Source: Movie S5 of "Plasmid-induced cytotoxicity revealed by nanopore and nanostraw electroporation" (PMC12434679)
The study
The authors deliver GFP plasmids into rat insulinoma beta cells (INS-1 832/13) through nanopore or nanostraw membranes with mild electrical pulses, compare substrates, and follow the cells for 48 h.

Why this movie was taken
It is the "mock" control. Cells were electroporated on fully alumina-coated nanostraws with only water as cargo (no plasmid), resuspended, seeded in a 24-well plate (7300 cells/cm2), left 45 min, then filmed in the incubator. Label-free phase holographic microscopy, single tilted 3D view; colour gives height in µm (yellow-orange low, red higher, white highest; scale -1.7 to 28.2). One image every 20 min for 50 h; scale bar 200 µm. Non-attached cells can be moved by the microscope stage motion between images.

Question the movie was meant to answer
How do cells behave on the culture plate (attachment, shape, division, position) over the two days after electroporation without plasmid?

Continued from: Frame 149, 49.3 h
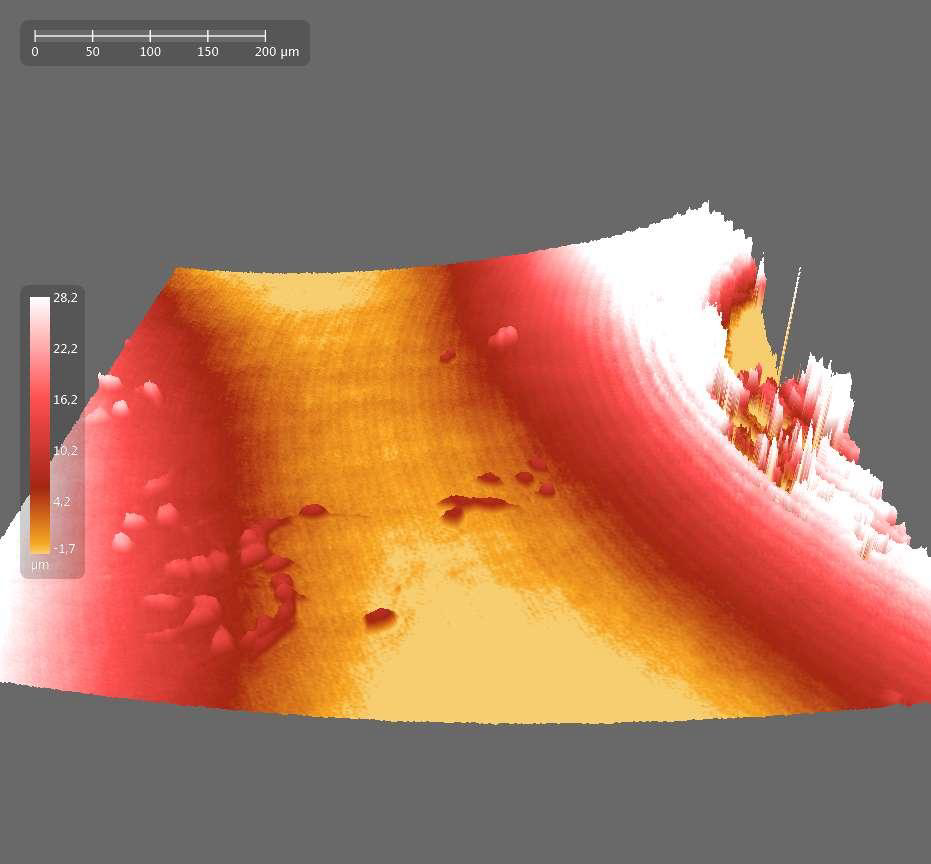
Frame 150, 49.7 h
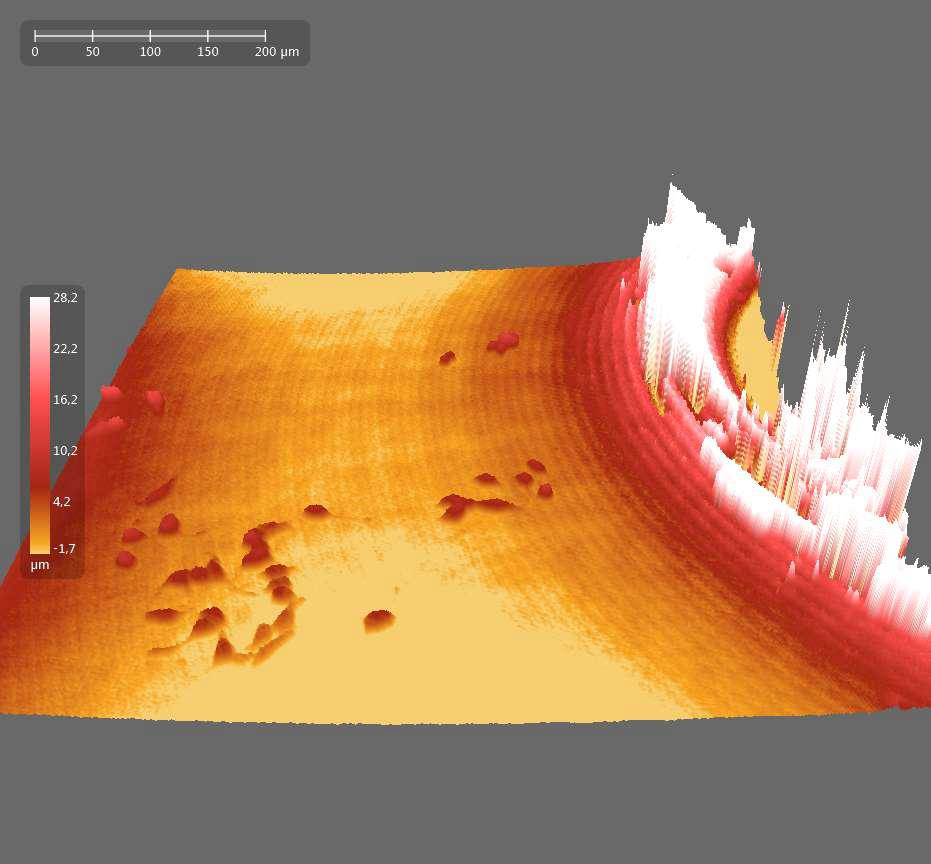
The beta cells stay anchored and exchange only local contacts over these 20 min, with no coordinated detachment or collapse. In the large group, the curved front chain divides into a compact, lobed rear part and a thinner front spindle, still nearly touching. A low bridge now seems to link that spindle to the dome beside it, although part of it may have been hidden before. Probably contraction gathers some neighbours while weaker contacts are stretched.

In the middle group, the bar-shaped body and its small neighbour come into contact again, and two cells near the side edge appear as one elongated body. Both fit reversible adhesion between existing cells. The far mound keeps a tall dome with a lower side lobe, and no division is clear.

The strand beside the outlying rear cell is barely visible, but its contrast is too variable to call release. Lower apparent heights across the large group follow the flattening background, so they do not show that the cells spread.

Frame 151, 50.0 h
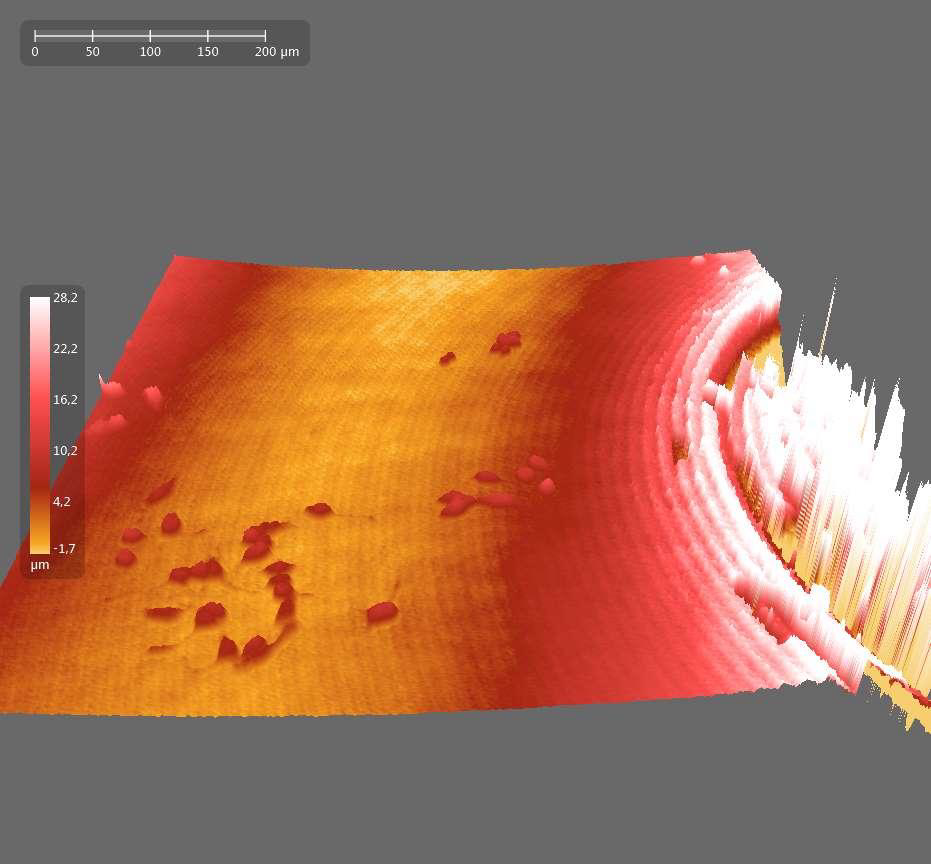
The beta cells stay anchored while neighbours pull in and relink. In the large group, the thin front spindle shortens into a thick, tapered body beside the former dome, its tail still reaching back to the lobed rear part of the chain. Actomyosin contraction probably gathered the cell along contacts that held. Just behind, the low chain compacts.

In the middle group, the bar-shaped body narrows to a thin neck before a spindle-shaped neighbour, so a contact or process is being stretched, and a nearby cell points a fine process toward two cells now nearly touching. The strand beside the outlying rear cell is visible again, so its apparent loss at 49.7 h was poor contrast. Taller-looking cells there follow the rising background.

After 50 h the movie shows lasting attachment, motility and reversible cohesion after electroporation without plasmid. Proliferation is now the best explanation for much of the rise from about ten bodies to roughly forty: before the optical disturbance the settled groups had about doubled their phase volume since 8 h, and two cells had rounded and split evenly. Arrivals and unstacking add to the body count, so no division rate can be given.

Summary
INS-1 beta cells that land rounded must rebuild integrin adhesions and actin protrusions, while cell-cell contacts and cortical contraction, probably through cadherins and actomyosin, draw neighbours together. At 0 h about ten compact domes lie on the plate. By 6 h some have gathered into clusters, and poorly anchored cells have disappeared. From about 9–13 h one cluster disperses as its cells elongate and separate, and by 26.7 h the large group is a loose network of low cells, chains and domes. Cohesion then returns repeatedly: clumps and chains form, open and re-form within hours. At 39.3 h the large group is a field of about twenty bodies, and the far and middle bodies of 26.7 h have each opened into several. At 40.7 and 47.7 h a rounded cell splits evenly in two. At 48 h spindles, chains and tall domes coexist. Cells outside the optical disturbance that begins near 48.3 h remain attached at 50 h. The system never settles into either a sheet or stable islands.

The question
The movie answers most of it.
- Attachment is clear: groups hold their places for two days (26.7, 39.3 and 48.0 h), although loose cells come and go early.
- Shape is clear: round domes at 0 h become a changing mix of spindles, lenses and clumps.
- Position is fairly clear: cells crawl and swap partners locally, although stage motion probably moved some.
- Division is probable, its rate unknown. Bodies rise from about ten to roughly forty; arrivals and unstacking contribute, but the far, middle and large groups each about double in phase volume between 8 and 45 h. Two domes round and split evenly within 20 min (40.3–40.7 and 47.3–47.7 h); a third candidate (42.0–42.3 h) is weaker.

File order makes this the water-only movie. In the paper's untreated movie cells also cluster, disperse and multiply, so these behaviours do not need electroporation. Whole-field phase volume rises about 2.4-fold there from 9 to 47 h, 1.8-fold here. One field each cannot establish an effect, although an earlier study of this line found fewer cells 48 h after mock nanopore pulses than in untreated controls (PMC11247384).

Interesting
1. A slow first day. The three groups together gain about 1.2-fold in phase volume from 8 to 25 h and 1.6-fold over the next 20 h. Recovery from pulses or replating could delay growth; the untreated field gains more in the same first period. Arrivals and optical bias keep confidence moderate. Test with a nuclear reporter, lineage tracking and EdU in many fields, pulsed and unpulsed.

2. Cycles of compaction and dispersal. Groups repeatedly pile up and reopen, suggesting that contractility and cohesion nearly balance substrate traction. I am confident in the cycling, less so in the mechanism. Test with E-cadherin and myosin imaging, cadherin blockade or ROCK inhibition.

3. Spacing and trails. At 39.3 h many cells sit apart at similar distances, which could reflect contact inhibition of locomotion; thin strands left behind contracting cells look like retraction fibres and might guide return. Confidence is low to moderate. Test with faster imaging, membrane and actin labels, and comparison of spacing and contact outcomes with random-walk simulations.

